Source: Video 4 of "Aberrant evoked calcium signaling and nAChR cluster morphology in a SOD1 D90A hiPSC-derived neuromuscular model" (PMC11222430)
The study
The authors derive skeletal muscle cells from control human induced pluripotent stem cells and from a line carrying the ALS mutation SOD1 D90A, and compare their differentiation, acetylcholine receptors and calcium responses.

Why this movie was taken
It is one of four calcium recordings (control or mutant, with or without toxin). Here SOD1 D90A myotubes, differentiated for 4 days without motor neurons, were pre-treated with α-bungarotoxin (3 µg/mL), a blocker of nicotinic acetylcholine receptors. Grey signal is Fluo4, a dye that brightens when calcium rises. Single confocal view, 20x objective, one frame every 2 s. By protocol, plain medium is added after about 30 s as a fluid-addition control and 500 nM acetylcholine (ACh) after about 1 min; on-screen labels mark additions. Scale bar 100 µm.

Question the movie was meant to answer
How does calcium in these pre-treated mutant myotubes behave before and after each addition?

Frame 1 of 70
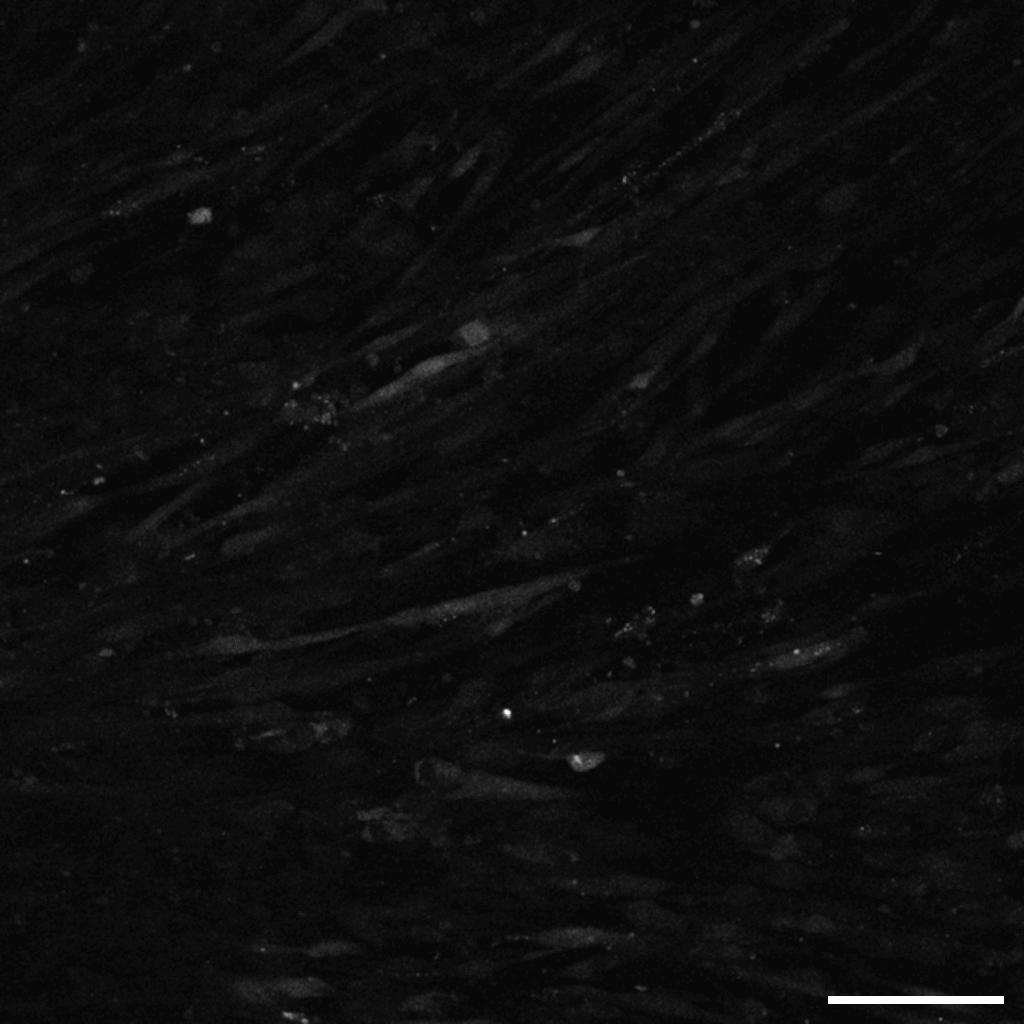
These SOD1 D90A muscle cells are at rest as a population, with cytosolic calcium apparently low. Most show only faint Fluo4 signal, and their long, roughly parallel, spindle-shaped bodies fit young myotubes aligning after four days of differentiation, probably mixed with unfused myoblasts.

In skeletal muscle generally, ACh opens nicotinic receptors, cations enter and the membrane depolarizes. The voltage sensor Cav1.1 then triggers ryanodine receptors to release calcium from the sarcoplasmic reticulum, and SERCA pumps return it. Immature myotubes can also carry receptors along their surface without any nerve, so bath-applied ACh can stand in for the missing motor neurons. α-Bungarotoxin binds the receptor's α subunit almost irreversibly and should close this route. The medium addition tests whether flow alone disturbs calcium; ACh then tests whether any response escapes the block. Spontaneous or mechanically evoked calcium release would not need these receptors.

A few elongated cells and a small tapered cell are moderately brighter, which could mean higher resting calcium but also more dye, since Fluo4 is not ratiometric. The bright specks and compact round bodies are probably compartmentalized dye, debris or stressed cells. A single frame cannot show whether any cell is spontaneously active.

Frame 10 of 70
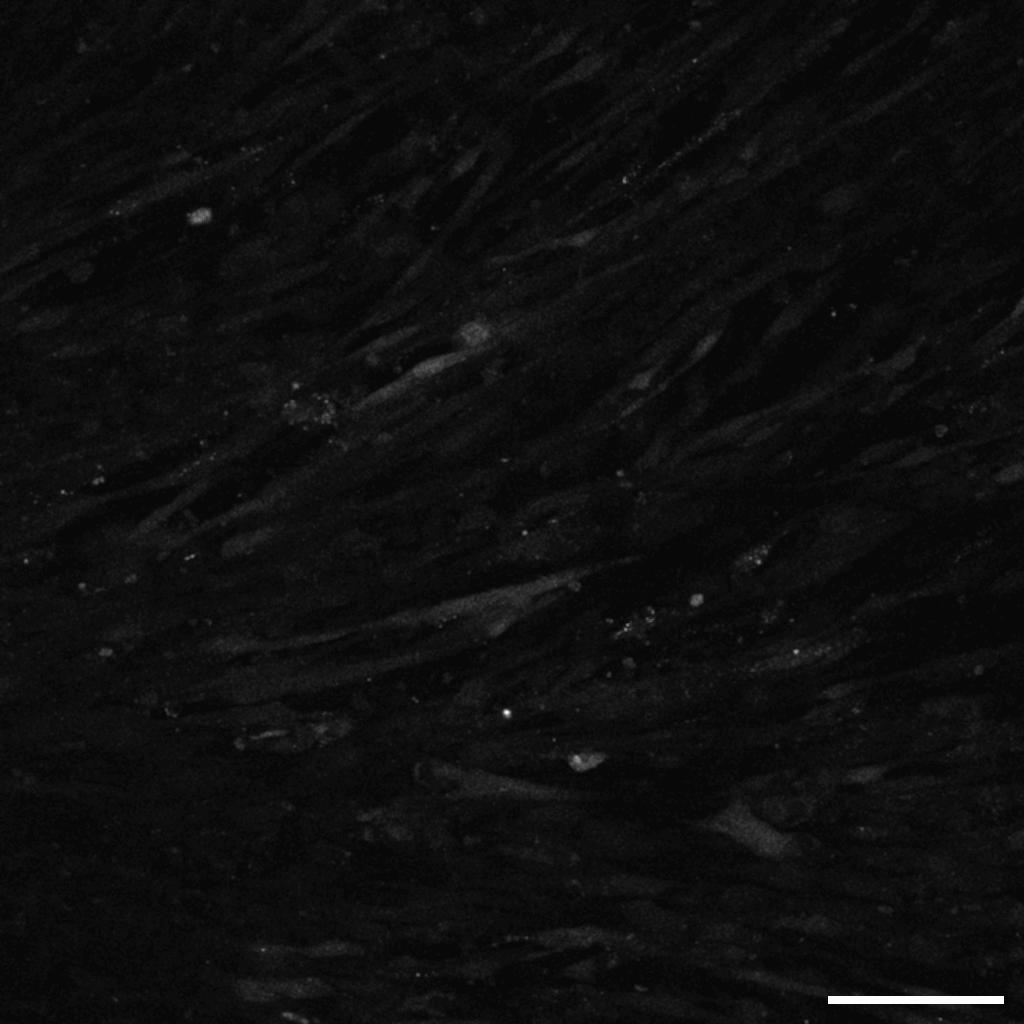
A few of these mutant cells are spontaneously active while the population stays quiet. About 18 s in, before any addition is due, a short, broad cell in the lower field that was almost invisible brightens throughout its body within one 2 s interval, while its neighbours do not follow. A rise that fast and cell-wide suggests release from internal stores, through ryanodine or IP3 receptors, perhaps with calcium entry; its shape suggests an unfused cell. A slender cell near the top brightened briefly around 4–6 s and then faded, and a spindle-shaped cell right of centre rose by about 16 s.

Two elongated cells that were brighter at the start have dimmed, so some of that early signal was probably calcium being cleared by SERCA and membrane pumps, not just extra dye. With no ACh added and nicotinic receptors presumably blocked, these scattered events set a baseline: a lone flash after ACh would not by itself show receptor activation.

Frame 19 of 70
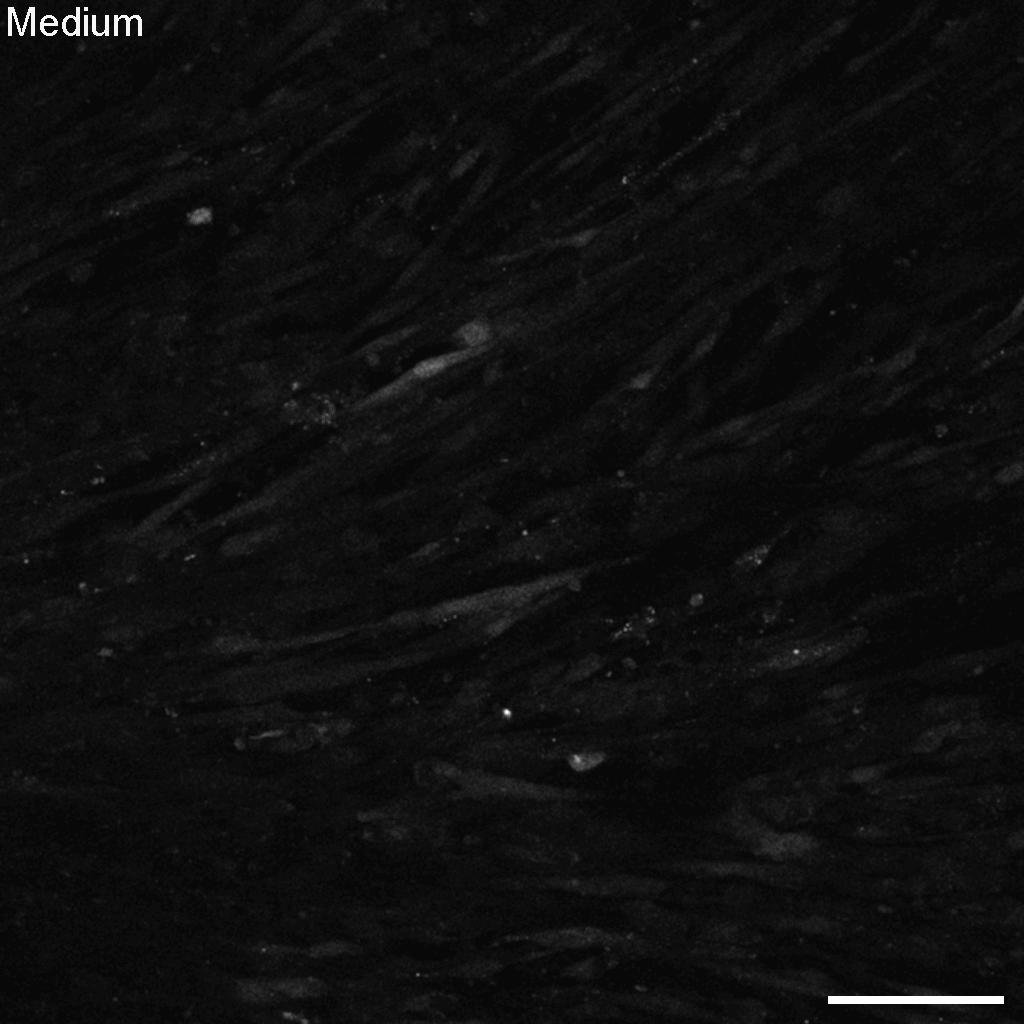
The mutant cells keep firing individually, and adding medium does not recruit the population. At about 20 s, before the addition, the spindle-shaped cell right of centre brightens sharply along its whole length and is back near its resting signal by 22 s, while its parallel neighbours stay dim. Such a brief rise confined to one cell suggests a burst of release from internal stores, perhaps triggered by a spontaneous depolarization, then clearance by SERCA and membrane pumps. The short, broad cell lower down recovers far more slowly: it has lost about half its rise by 26 s, yet is still above rest at 36 s after a small second rise at its far end near 34 s. Release or clearance therefore differs between cells, probably with cell type or maturity.

The medium label appears at 28 s. A small elongated cell in the lower right flashes in that frame and has dimmed by 30 s, and a thin cell below the broad one rises at 36 s, but such isolated events are no more than the earlier background. Through 36 s no shared rise follows, so fluid flow and any mechanosensitive entry have not visibly driven a population response. This quiet control says nothing yet about the toxin block, because no agonist is due until later.

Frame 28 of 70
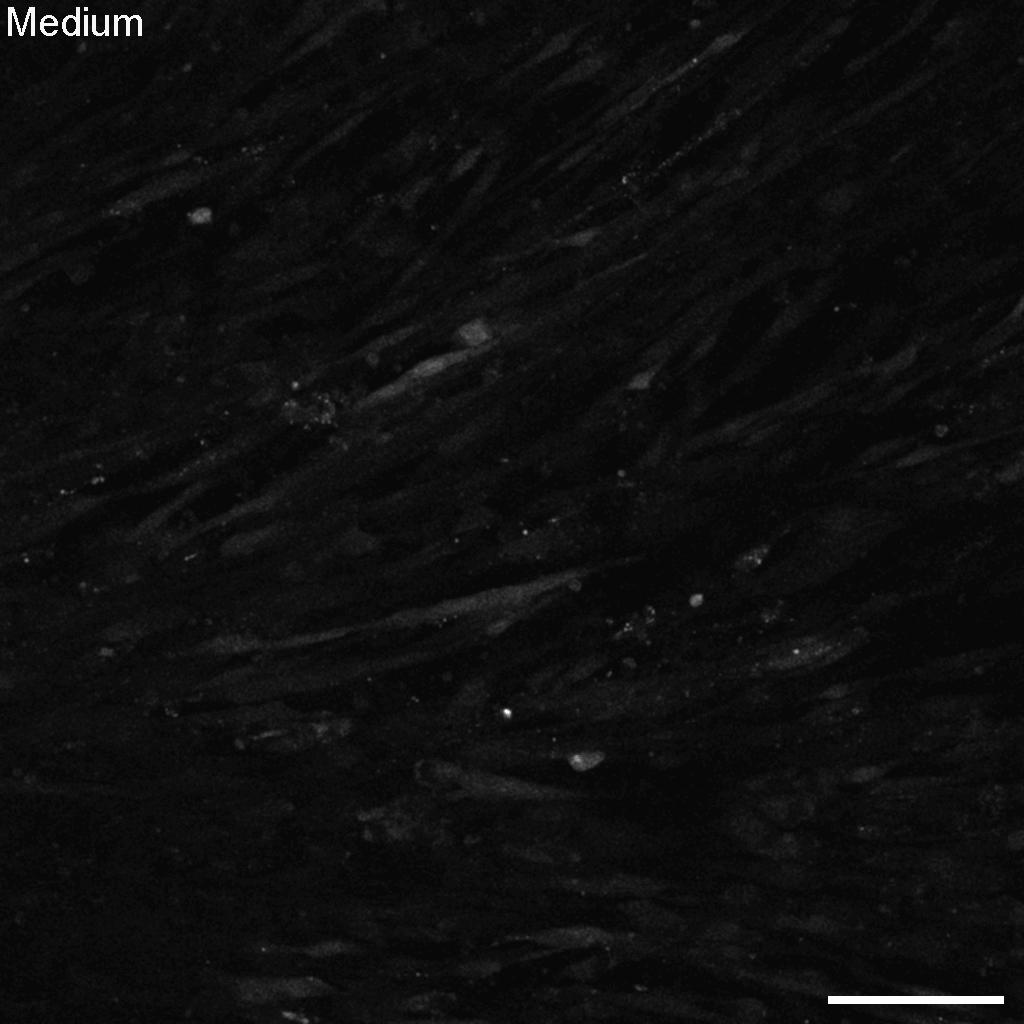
The mutant cells stay quiet as a population through 54 s, and their calcium activity remains scattered and unsynchronized. A small oval, spindle-shaped cell just right of the central myotubes, barely visible at 36 s, is bright along its body by 38 s, then dims steadily: its rise is halved about 10 s later and nearly gone by 54 s. That fast rise and slow decline differs sharply from the 2 s flash at 20 s. It could reflect prolonged IP3-receptor release or weaker SERCA and pump clearance, perhaps in an unfused or non-muscle cell; Fluo4 alone cannot separate these.

The thin cell that rose at 36 s follows the same course and is at rest by 50 s, while the broad cell that rose at 18 s has finally returned to rest by 42 s. Two faster events resemble the flash instead: a slender cell at the upper left lights for about 2 s at 44 s, and the slender cell near the top that fired at 4–6 s is raised again at 52–54 s. Their neighbours do not follow, so there is no sign of calcium spreading between cells.

The medium label persists, so these events need no added ACh. They strengthen the baseline against which the coming ACh addition must be judged.

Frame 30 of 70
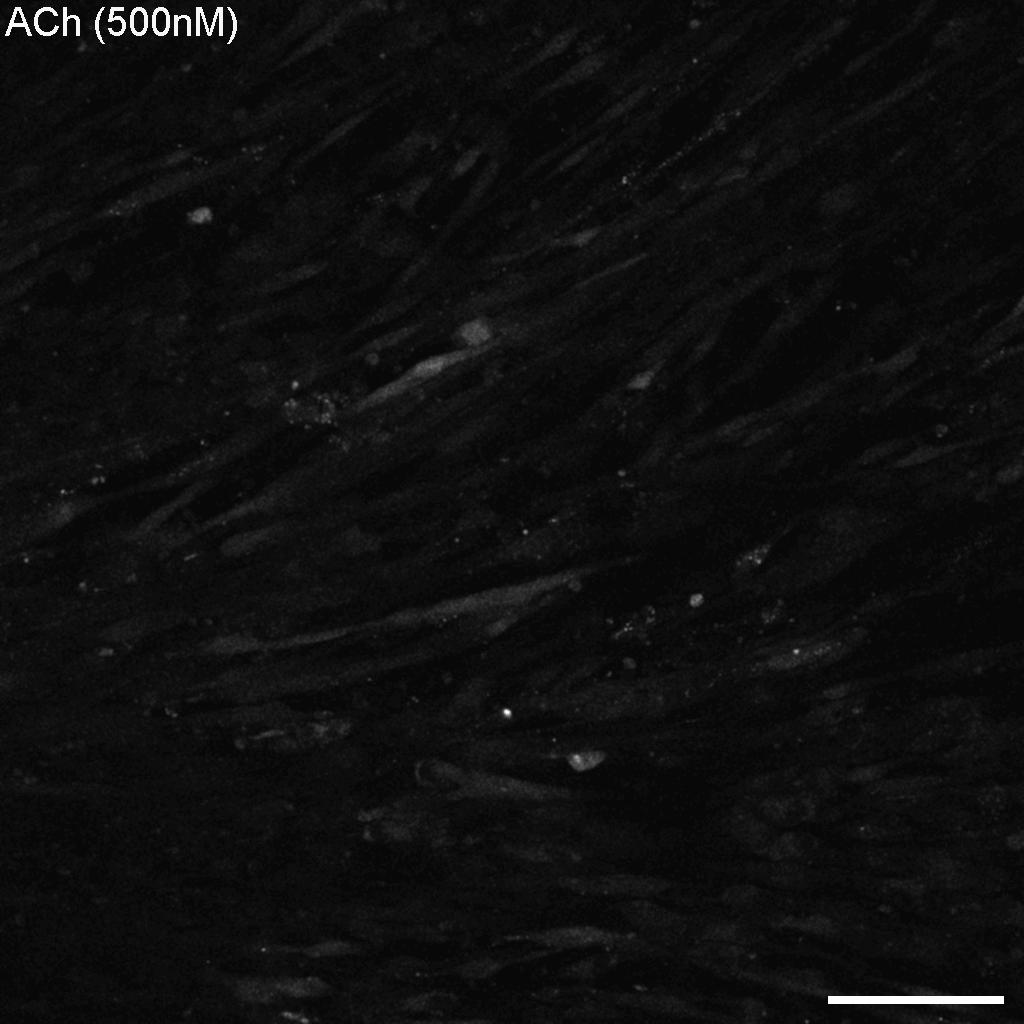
The mutant cells show no population calcium rise in the first frame labelled ACh, at 58 s. The long myotubes near the center and the brighter spindle-shaped cell above them hold their earlier Fluo4 signal. Only weak, single-cell changes appear: a slender cell at the upper right that had brightened by 54 s is fading again, and a cell at the far left had already brightened slightly by 56 s, before the label changed. Both fit the spontaneous background, so neither can be credited to ACh.

This is too early to call the receptors blocked. Nicotinic channels open within milliseconds of binding ACh, and store release follows quickly, but the agonist must first mix through the medium and reach these cells, and the label may not mark its exact arrival. The next several seconds are the real test: unblocked receptors should produce near-synchronous rises in many cells, whereas an effective toxin block should leave only scattered activity.

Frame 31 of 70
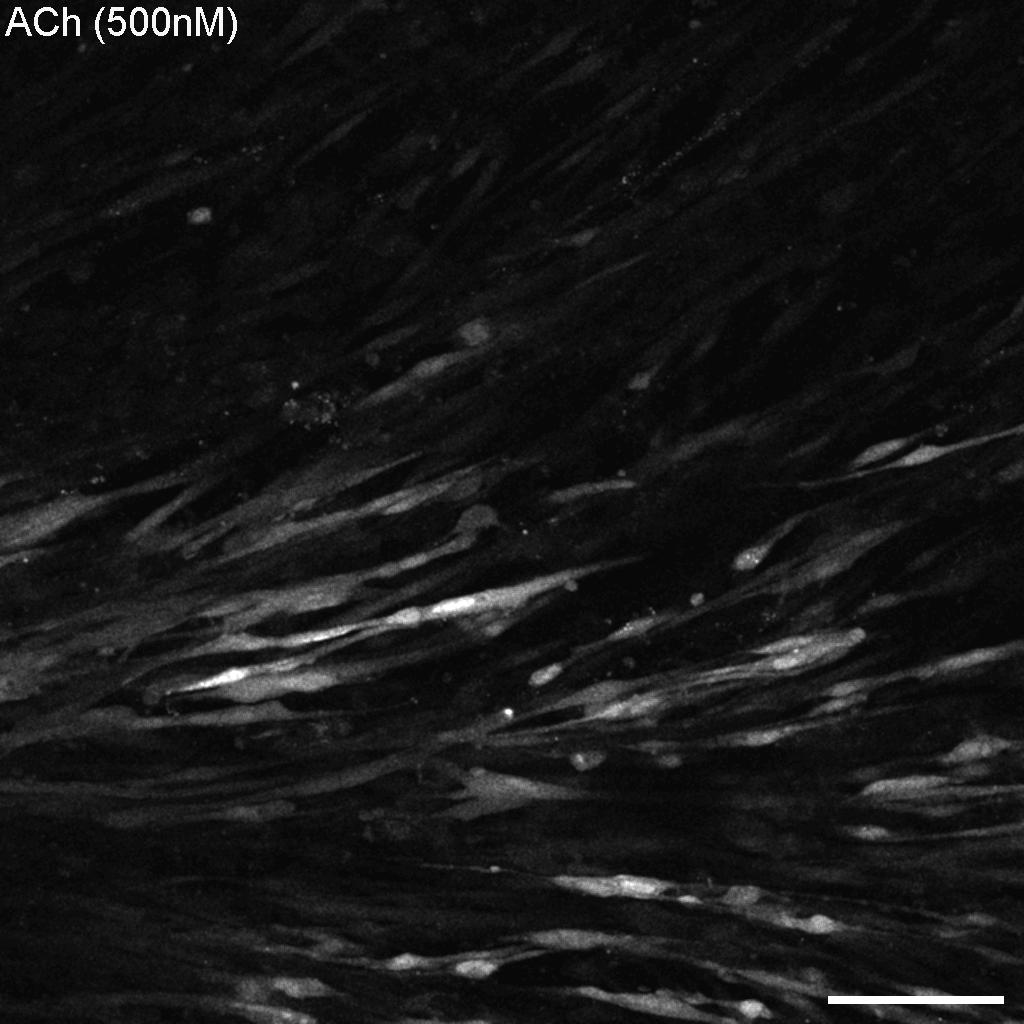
The mutant cells now respond together: within one 2 s interval, at 60 s, dozens of myotubes and spindle-shaped cells across the middle and lower field raise cytosolic calcium along their whole bodies. Several were nearly invisible at 58 s. This differs from the earlier solitary flashes, and medium alone produced nothing like it, so ACh is the likely trigger.

The toxin therefore has not abolished the response. Residual unblocked nicotinic receptors could depolarize the cells and drive Cav1.1-ryanodine release, but muscarinic, IP3-linked release remains possible. The brightest oval patches within some myotubes are probably nuclei filling with calcium, or thicker regions.

Cells in the upper field stay at rest. They may be less responsive or reached later by ACh, but a line scan from top to bottom could have passed them before ACh arrived, so the next frame should help decide. The compact round bodies barely change, consistent with debris or stressed cells.

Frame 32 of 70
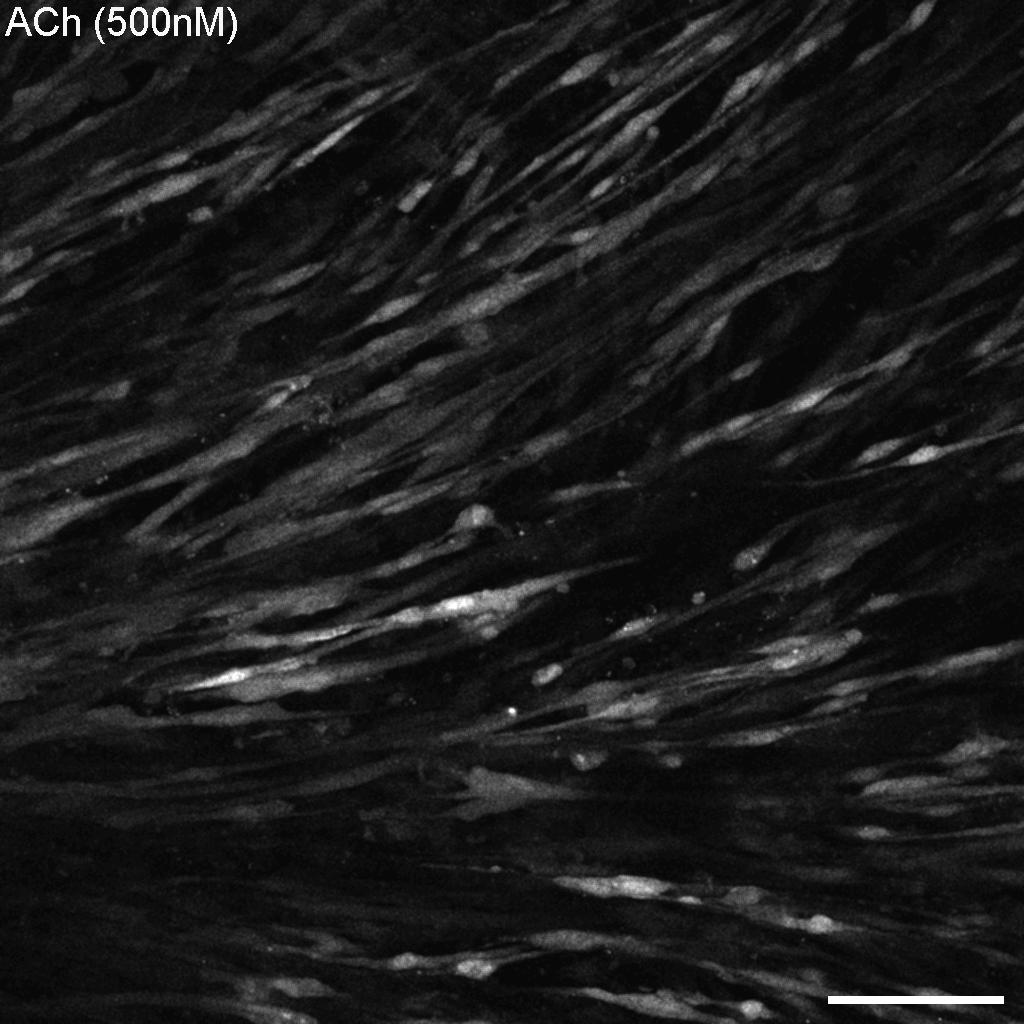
The calcium response now spans nearly the whole culture: by 62 s, myotubes and slender spindle-shaped cells throughout the upper field, almost invisible at 60 s, are raised along their full lengths. The upper cells were therefore not unresponsive. At 60 s some long cells looked lit only in their lower part and are now continuous, which favors the line-scan explanation, with ACh probably arriving mid-scan, over a slow spread between cells.

The rise also appears to engage the contractile machinery. A small round body attached at the tip of the broad central myotube began to move at 60 s and has now been pulled about 7 µm toward the middle of that cell. Small particles elsewhere shift by about 2–3 µm in opposite directions, so the myotubes are probably shortening; fluid flow would more likely push everything one way.

Cells that rose first mostly hold their signal, with slight dimming in some, so release and entry still roughly balance SERCA and pump clearance. Such a shared, rapid onset fits receptors on each cell driving depolarization and ryanodine-receptor release, and is less typical of muscarinic IP3 signaling, though it does not exclude it. The toxin evidently left enough ACh sensitivity to recruit most visible cells; whether it weakened the response requires the untreated mutant recording.

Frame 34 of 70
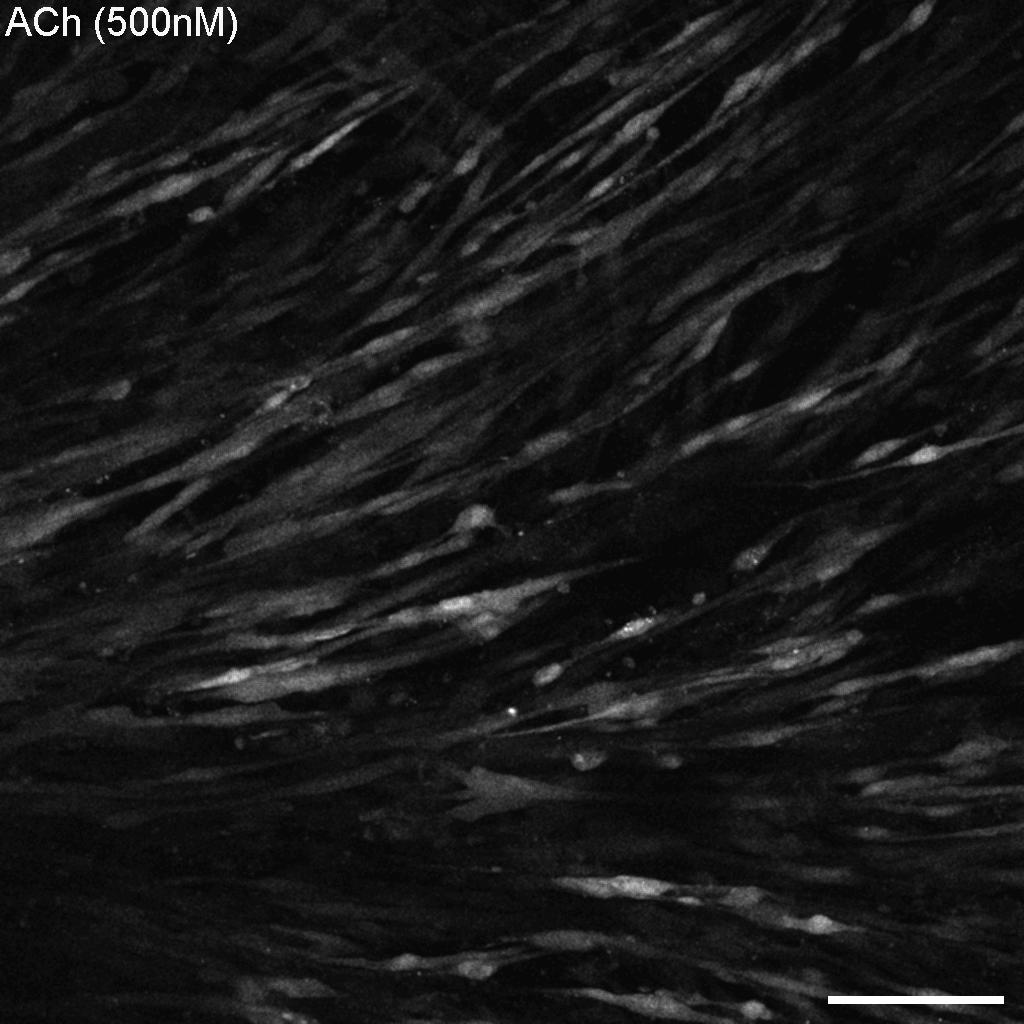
The mutant cells have passed the peak of their shared response and are now lowering cytosolic calcium, although ACh was only just added and presumably remains. Between 62 and 66 s Fluo4 dims gradually across most of the culture, with the average responding cell at about three quarters of its peak rise. SERCA and membrane pumps are therefore probably outpacing release and entry. The drive itself may also be weakening, through nicotinic receptor desensitization, inactivation of voltage-gated channels or partial store depletion; this recording cannot separate these.

Recovery is uneven. A short, oblong cell in the upper field loses nearly half its signal within 4 s, while a spindle-shaped cell at the right and the brightest central myotubes decline less. The bright oval patches in the central myotubes fade too, as expected if they are nuclei following cytosolic calcium.

A few cells already do something different from a smooth decline. A small cell left of center drops to half its signal at 64 s and is back at its peak by 66 s, while its neighbours only fade. Particles on the cells keep their brightness, so this is a second release of calcium in that cell rather than a change of focus: the shared response is beginning to break up into separate firing.

